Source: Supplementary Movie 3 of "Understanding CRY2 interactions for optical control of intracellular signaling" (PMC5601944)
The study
The authors examine how charged residues at the two ends of the Arabidopsis photoreceptor CRY2 (light-sensing region, amino acids 1–498) affect its blue-light-dependent interactions with itself and with its partner CIB1, using mutants expressed in mammalian cells.

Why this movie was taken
It compares variants mutated at residues 489 and/or 490, which in wild type are arginine (positive) and glutamate (negative). Six labelled panels show live COS7 cells, each expressing one mCherry-tagged variant without CIB1. Top: E490G (490 made neutral), E490R and E490H (both residues positive). Bottom: R489D and R489E (both residues negative), and R489E,E490R (charges swapped). Grey level is mCherry fluorescence, showing where the CRY2 protein is. Imaging is epi-fluorescence with a 100x objective. Blue light was given as 200 ms pulses every 5 s for 500 s; the printed clock runs from 0 to 500 s. No scale bar is shown.

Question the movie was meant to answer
Does the distribution of each CRY2 variant in the cell change under blue light, and if so how, when, and how does it differ between variants?

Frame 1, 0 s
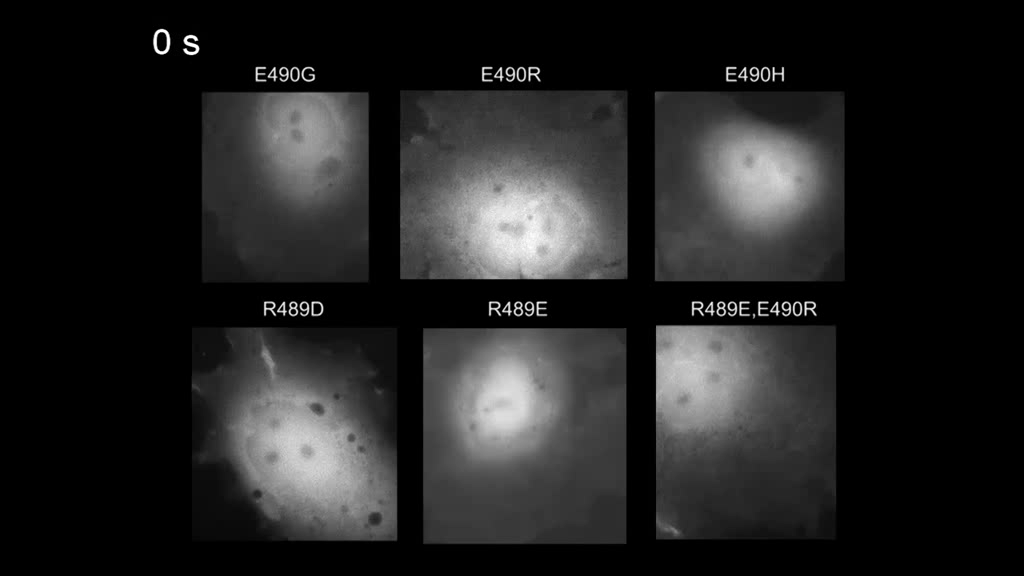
Each COS7 cell expresses the light-sensing region of CRY2, a flavin (FAD)-binding photoreceptor, fused to mCherry. In earlier work, blue light absorbed by the flavin switches CRY2 into an active state that binds CIB1 and also other CRY2 molecules, forming oligomers that can grow into visible clusters and that fall apart over minutes in the dark. With no CIB1 expressed here, any clustering should mainly reflect CRY2 self-association. The experiment asks how charge at residues 489 and 490, near the end of the fragment, tunes it: E490G, known elsewhere as CRY2olig, clusters strongly, and positive charge may favour assembly while negative charge opposes it.

At time zero all six variants appear dispersed, with smooth mCherry signal and no distinct puncta, so most CRY2 is probably monomeric or in oligomers too small to resolve. The protein occupies both cytoplasm and nucleus; dark spots within the nuclei are probably nucleoli that exclude it, and the round cytoplasmic voids in the R489D cell are probably vesicles or vacuoles. The brighter cell centre partly reflects greater thickness, since epi-fluorescence collects light through the whole depth, so it need not mean nuclear enrichment. From this shared baseline, puncta with depletion of the diffuse pool would indicate clustering.

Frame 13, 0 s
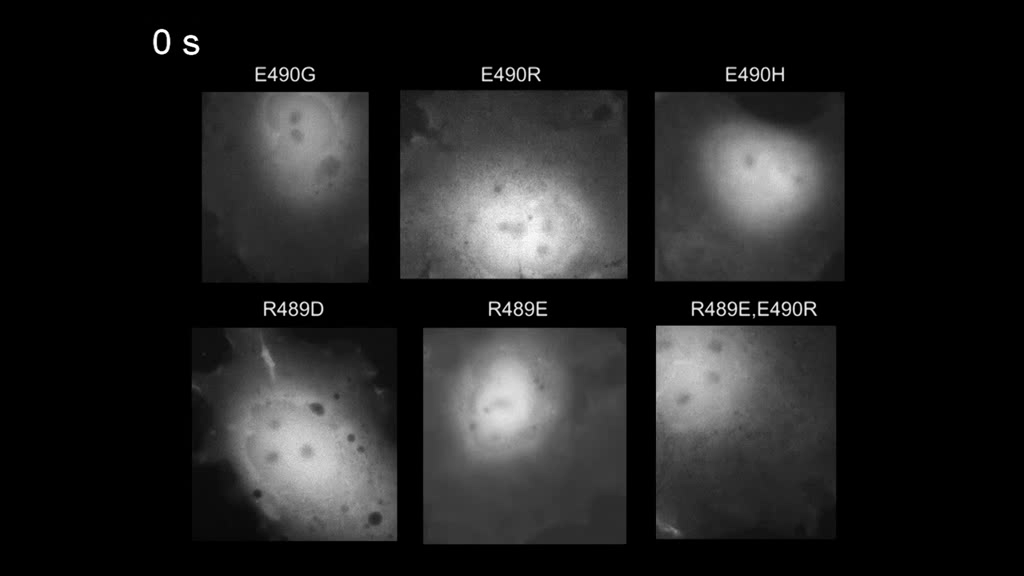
CRY2 has not visibly redistributed in any of the six variants: the mCherry signal stays smooth through cytoplasm and nucleus, the nucleoli still exclude it, and no puncta appear, even in E490G, the variant expected to cluster most readily. The slight change in graininess in the E490R cell is no larger than the flicker between neighbouring frames, so it does not show oligomers forming.

Because the clock still reads 0 s, little or no experimental time has probably passed. This therefore confirms the dispersed starting state but does not show that any variant resists blue light. The lack of puncta does suggest that none of these charge changes drives large-scale assembly before the light series, although small oligomers would go unseen. The test begins once the clock advances and repeated pulses build up a pool of photoactivated CRY2.

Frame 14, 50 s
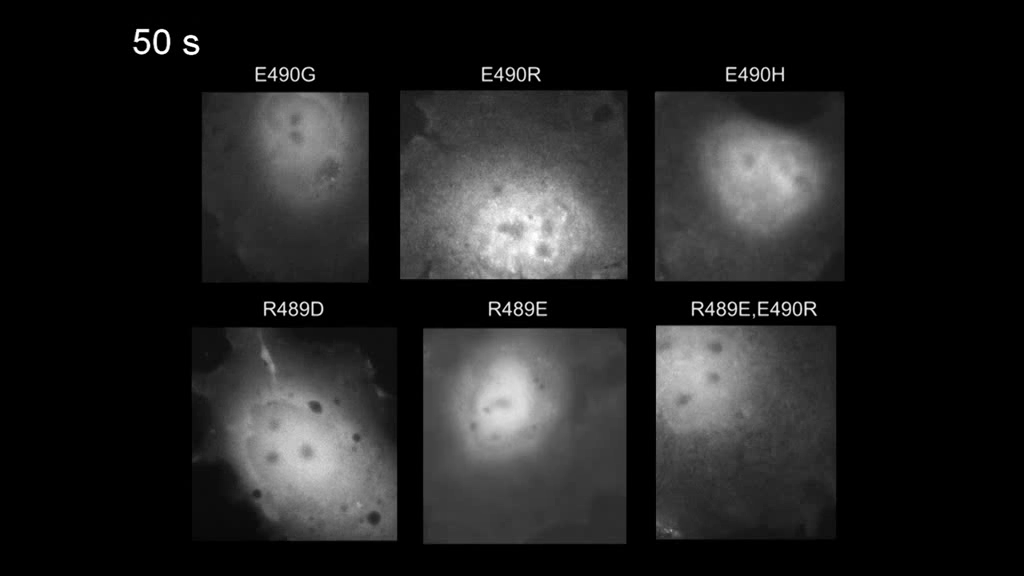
Photoactivated CRY2 has begun to self-associate in the variants with positive charge at residue 490, and first over the nucleus. After about ten pulses, the E490R protein has gone from an even haze to coarse bright patches with a few small bright foci around the nucleoli, and E490H has turned from a smooth glow into a mottled one. Early oligomers are probably meeting and merging, but most protein still looks diffuse, especially in the outer cytoplasm. E490G shows only a few bright specks at the void near its nucleus, a weaker start than its reputation would predict; lower expression could slow it, since CRY2 clustering speeds up with concentration in other cells (PMC5482817).

The charge-swapped protein is at most slightly grainier across the main cell, but a smooth bright streak at the far edge of the field has broken into small spots, a first hint of assembly. R489E remains smooth. R489D does too, apart from one small bright speck beside a large vesicle-like void that was not there at 0 s; a single spot is too little to call clustering. The shifted voids in R489D fit vesicle movement. E490G and E490H also look dimmer, which could be bleaching as well as depletion of the diffuse pool.

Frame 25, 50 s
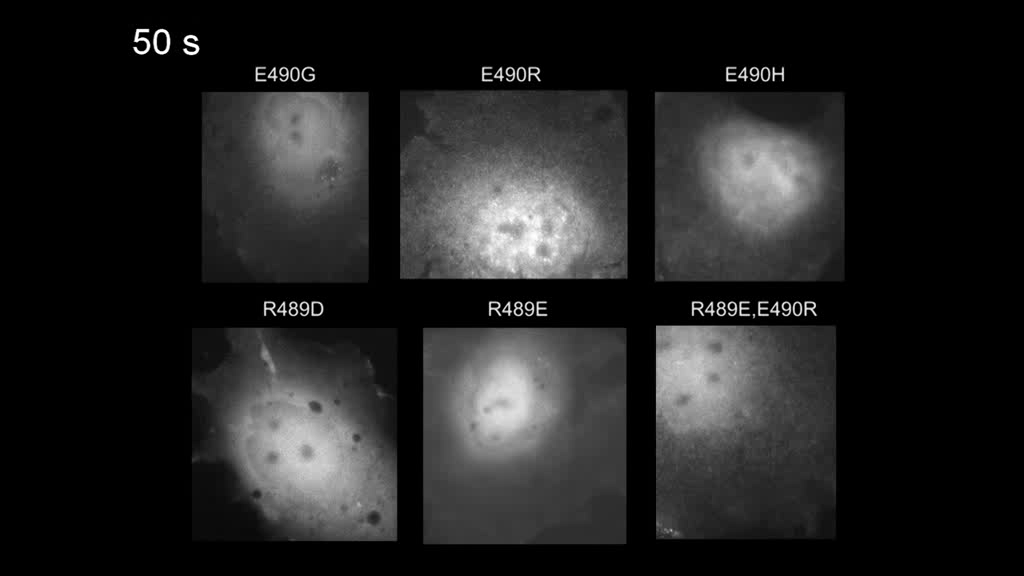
CRY2 shows no further assembly in any variant. The clock still reads 50 s, and even the mobile vesicle-like voids in the R489D cell, which had shifted between 0 and 50 s, now hold their positions. Probably little or no experimental time has passed, so this stillness does not mean that oligomerization has stalled or reached equilibrium.

The contrast between variants is unchanged: E490R protein remains patchy with small foci around the nucleoli, while R489D, R489E and the charge-swapped protein remain largely diffuse. The E490H mottling is faint and lacks discrete foci, but the same uneven patches persist over its nucleus and stand out more than the texture of R489E, so they probably report early oligomers. The few specks at the void in E490G likewise remain too sparse to show widespread clustering. Growth and merging of these structures with further pulses, along with loss of the diffuse pool, would distinguish real assembly from uneven cell thickness or image grain.

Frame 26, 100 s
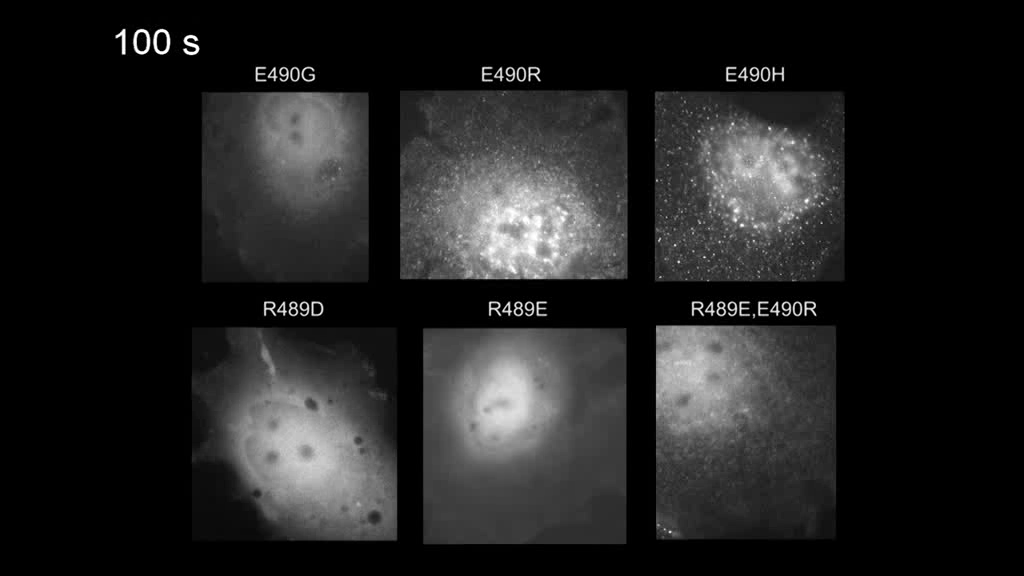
CRY2 E490H has crossed from mostly diffuse protein to widespread clustering within about ten more pulses. Its previously smooth cytoplasm is now filled with small foci, larger and denser around the nucleus, and the haze between them has darkened, consistent with oligomers drawing in the diffuse pool. The many separate foci suggest assembly started at many sites once enough photoactivated CRY2 had built up. The thicker cell centre stays hazier, so nuclear and overlying cytoplasmic protein cannot be separated well. This makes the faint mottling at 50 s more plausible as early oligomers.

E490R, which showed foci earlier, continues more gradually and has been overtaken: patches around the nucleoli sharpen and foci now reach the outer cytoplasm. The charge-swapped protein has gained fine specks, mainly in and around its nuclear region, so weak assembly is probably starting there too. Its delay relative to E490R suggests that glutamate at 489 slows arginine's effect. E490G remains largely diffuse, with at most finer grain, so its assembly lags in this cell, perhaps because of low expression.

R489E stays smooth, and R489D gains nothing beyond its single speck while vesicle-like voids move.

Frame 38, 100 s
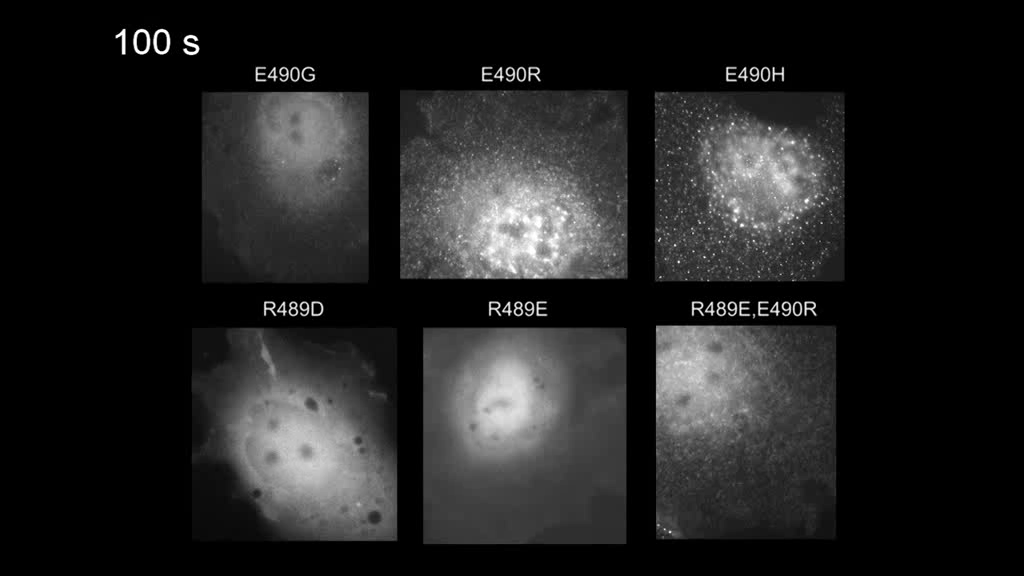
CRY2 did not redistribute further in any variant. The clock still reads 100 s, and individual E490H foci, the E490R patches around the nucleoli and the vesicle-like voids in R489D all keep their positions. Small clusters and vesicles should move at least a little in living cytoplasm, so this is probably the same time point held on screen, not assembly reaching a plateau.

The held view does support reading the E490H and E490R foci as real clusters, because the same spots persist while the fine grain flickers. In E490G, only a few specks, mostly around the void, persist, so most protein is still diffuse. The charge-swapped cell has fine specks but no foci as bright as those of E490R across its cytoplasm. A small group of brighter spots sits at the far edge of the field, where the signal was a smooth streak at 0 s. They are therefore probably light-induced clusters, not pre-existing lysosomes, although whether they lie in this cell's edge or a neighbour is unclear.

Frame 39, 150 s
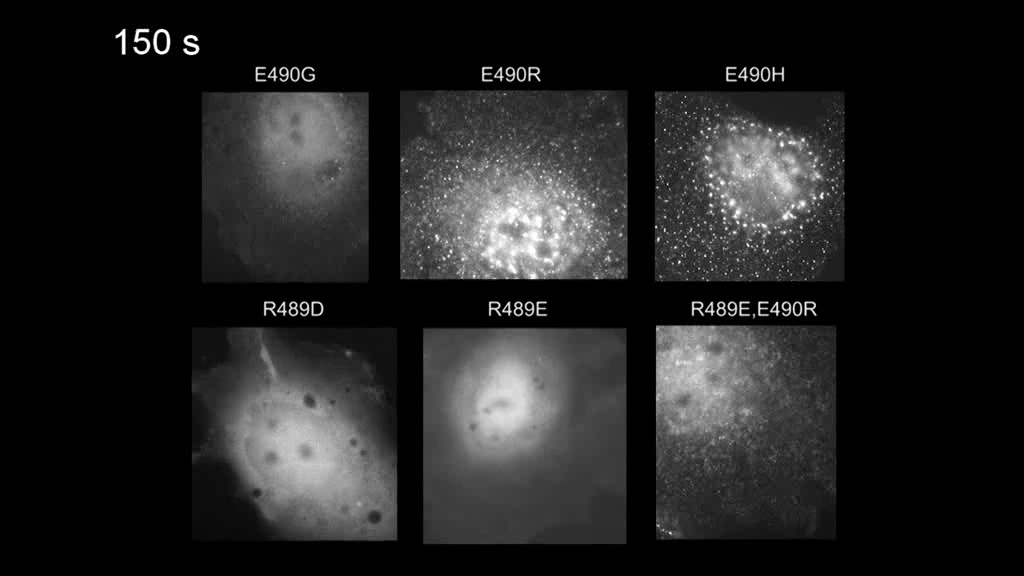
CRY2 E490R is now clustering throughout the cytoplasm, following the course E490H took earlier. Its fine speckle has resolved into many discrete foci around the nucleus and out toward the periphery, while the patches around the nucleoli have brightened against darker gaps. Oligomers are probably growing by capturing photoactivated CRY2 and by merging, though views 50 s apart cannot show individual fusions.

E490H has shifted from forming foci to enlarging them: those ringing the nucleus are bigger and stand out more clearly, and the central haze has thinned. Depletion of the diffuse pool fits, with some bleaching possible. E490R showed foci first, at 50 s, but E490H filled with them by 100 s and stays ahead, although expression level could contribute.

E490G gains only slight grain and a few faint specks. The charge-swapped protein roughly doubles its fine specks, some of them now brighter near its nucleoli, so its weak assembly is advancing. After about 30 pulses R489E remains smooth and R489D has only its one stationary speck. Slower assembly of the charge-swapped protein than of E490R supports an opposing effect of glutamate at 489; the diffuse single mutants alone do not, since a wild-type cell would be needed for comparison.

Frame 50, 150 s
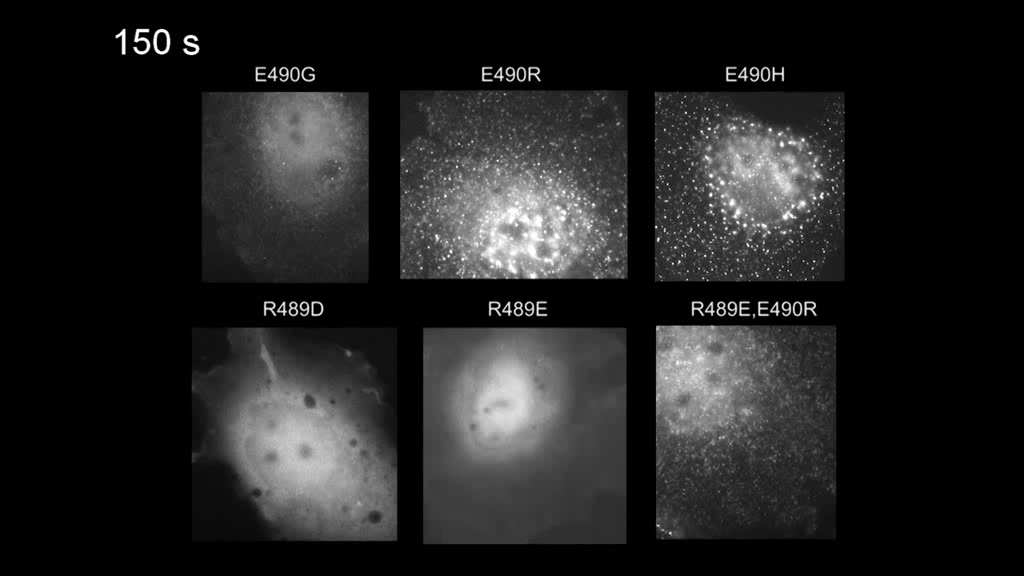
CRY2 shows no further assembly in any variant. The clock still reads 150 s, and the E490R and E490H foci and the vesicle-like voids in R489D keep their positions, so this is probably the same time point held on screen. It does not mean that clustering has reached a plateau.

The steady view supports two earlier readings. E490R foci in the thin outer cytoplasm persist in place, so this variant's assembly does extend well away from the nucleus. The charge-swapped protein shows fine specks over its nuclear region and through the cytoplasm, somewhat clearer than before, which modestly favours weak, widespread oligomerization. Because the sharpening comes without elapsed time, it probably reflects image rendering, not growth. If arginine at 490 promotes assembly while glutamate at 489 opposes it, such an intermediate response would be expected.

E490G remains mostly diffuse, and R489D and R489E still lack foci.

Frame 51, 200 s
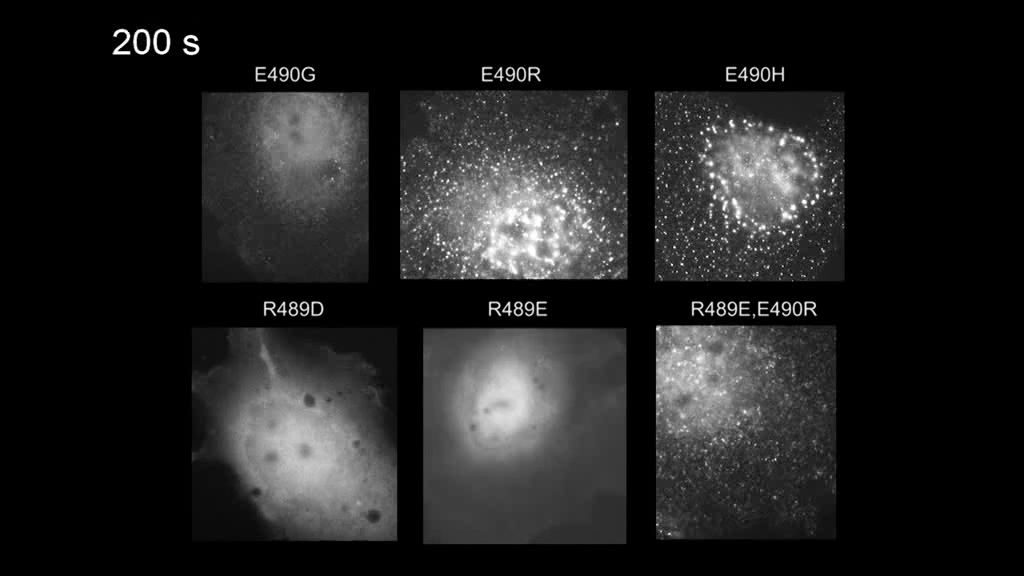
CRY2 clusters have moved from forming to coarsening in the two variants with positive charge at 490. Around the E490H nucleus, foci have become larger and some elongated or paired, forming a clearer ring, while those in the thin outer cytoplasm remain small. Neighbouring clusters are probably touching and merging where thicker cytoplasm supplies more protein, although movement during exposure could also stretch them. The nuclear region keeps a haze with only fine specks, so protein there may assemble into smaller clusters. E490R foci are brighter and better separated, consistent with the fine speckle being absorbed into larger clusters.

The charge-swapped protein now forms distinct foci around its nucleus and into the cytoplasm as the haze breaks up. This makes its earlier mottling more convincing as slow assembly: glutamate at 489 seems to delay arginine's effect without abolishing it.

E490G now has faint specks in much of the cytoplasm around its nucleus, not only at the void, so clustering is starting widely while most protein stays diffuse. After about 40 pulses R489E remains smooth and R489D's one speck is fading, while R489D's vesicle-like voids and thin cell edge keep moving, so that cell remains active.

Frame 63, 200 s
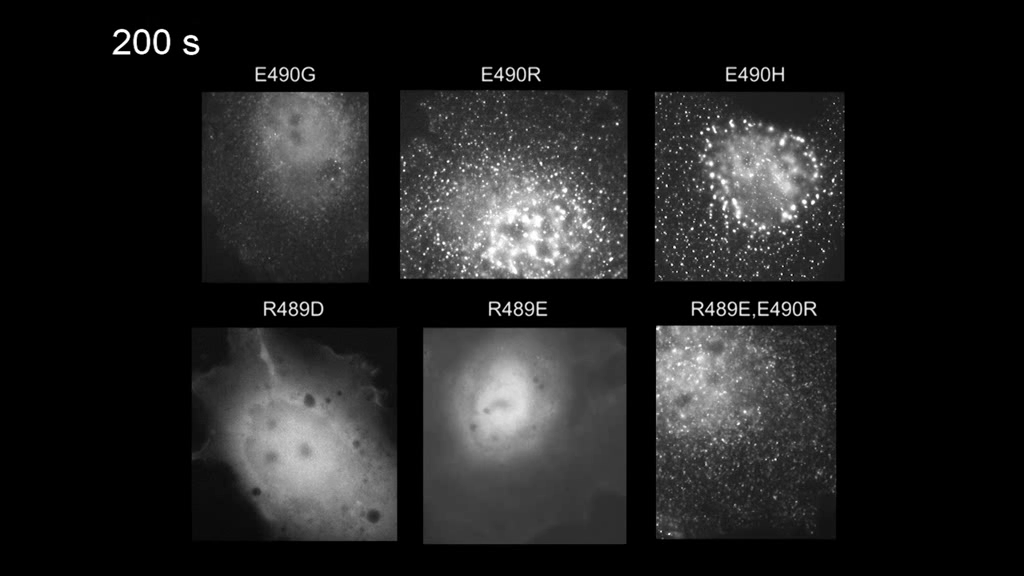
CRY2 did not redistribute further in any variant. The clock still reads 200 s, and the ring of E490H clusters around the nucleus, the E490R foci and the vesicle-like voids in R489D all keep their positions, so this is probably the same time point held on screen and not the end of coarsening.

The clearer rendering strengthens one reading. E490G protein shows faint, fine specks through much of its cytoplasm, with only about a tenth of them near the void. Small oligomers are therefore probably forming widely in this cell while most protein remains in the haze; because the specks are close to the image grain, later growth is needed to confirm this.

The charge-swapped protein keeps its small foci around the nucleus and into the cytoplasm, supporting slow but real assembly. R489E still lacks foci and R489D shows only its single fading speck, so most oligomers they form remain too small to resolve.

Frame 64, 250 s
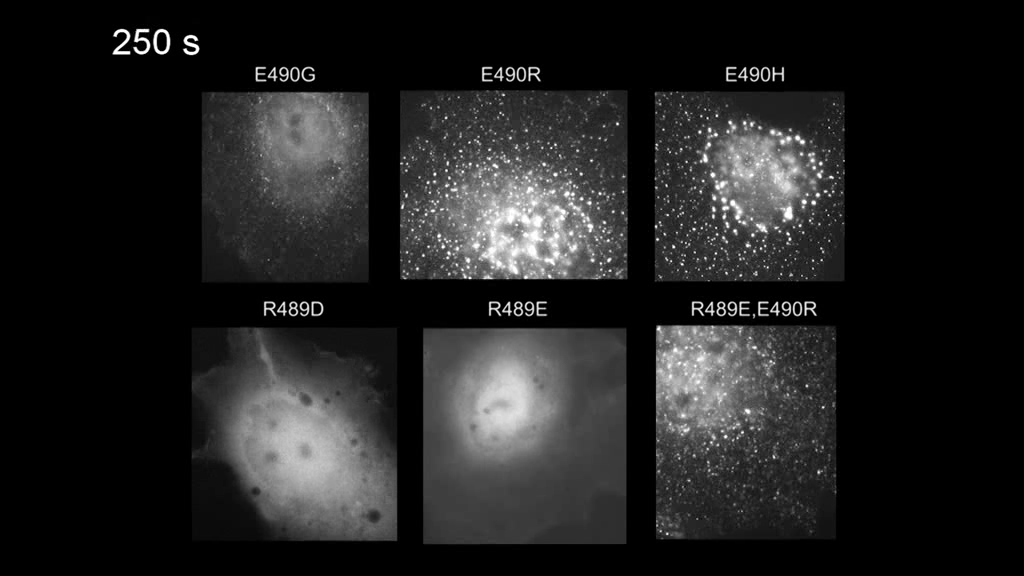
CRY2 assembly is slowing in the early responder while the slower variants catch up. E490H keeps the same ring of clusters around its nucleus and a similar number of peripheral foci, with a modest further shift of signal from haze into foci and local regrouping, such as neighbouring clusters at the ring's lower edge now forming compact bright masses. With much of its diffuse pool probably already captured, further change would depend increasingly on clusters meeting. E490R is coarsening, with brighter foci beside the nucleus and darker gaps between them.

The charge-swapped protein changes most in kind: its fine specks around the nucleus have become larger, brighter foci. This fits glutamate at 489 slowing assembly rather than blocking it.

E490G, though still weak, more than doubles the share of its signal in cytoplasmic specks, so its widespread clustering is real and growing, while most of its nucleus stays hazy. Its haze is dimmer, through depletion, bleaching or both.

R489E still forms no visible foci after about 50 pulses and R489D shows only a faded speck, although R489D's vesicle-like voids keep shifting and changing shape.

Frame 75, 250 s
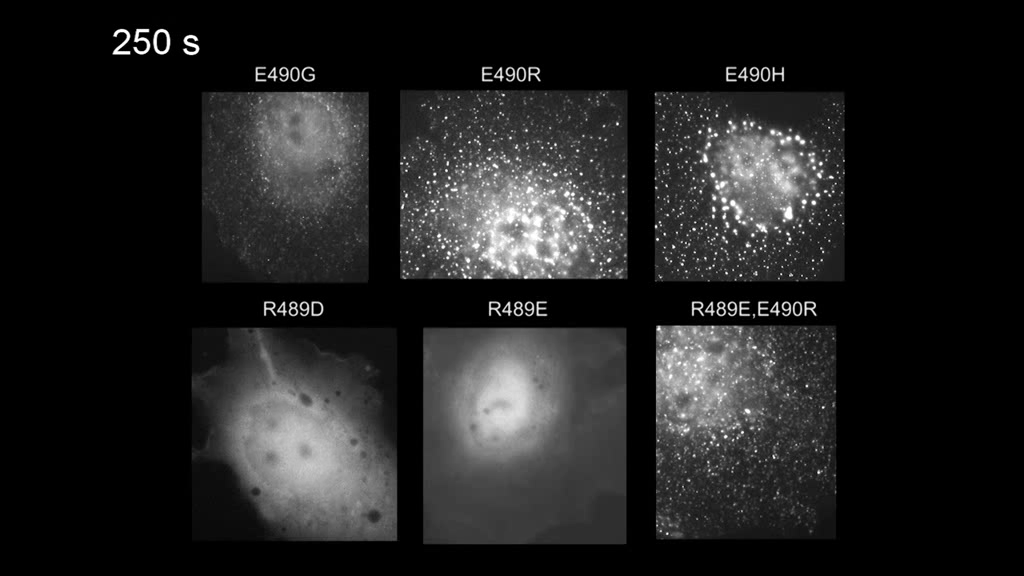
CRY2 did not redistribute further in any variant. The clock still reads 250 s, and the E490H ring, the E490R foci and the vesicle-like voids in R489D all keep their positions, so this is probably one time point held on screen, not a halt in assembly.

The steady view helps with the protein over the nucleus. E490R signal forms coarse, bright, partly joined masses between dark gaps that are probably nucleoli, so clustering may occur inside the nucleus too, although clusters above or below it would overlap in epi-fluorescence. E490H instead shows soft, blurred patches inside its ring; these could be out-of-focus clusters, so my earlier suggestion that nuclear protein forms smaller clusters is less secure.

E490G specks stand out slightly better in the cytoplasm, while its nucleus stays smooth around the nucleoli, supporting weak clustering that is mainly cytoplasmic. R489D and R489E still show no foci.

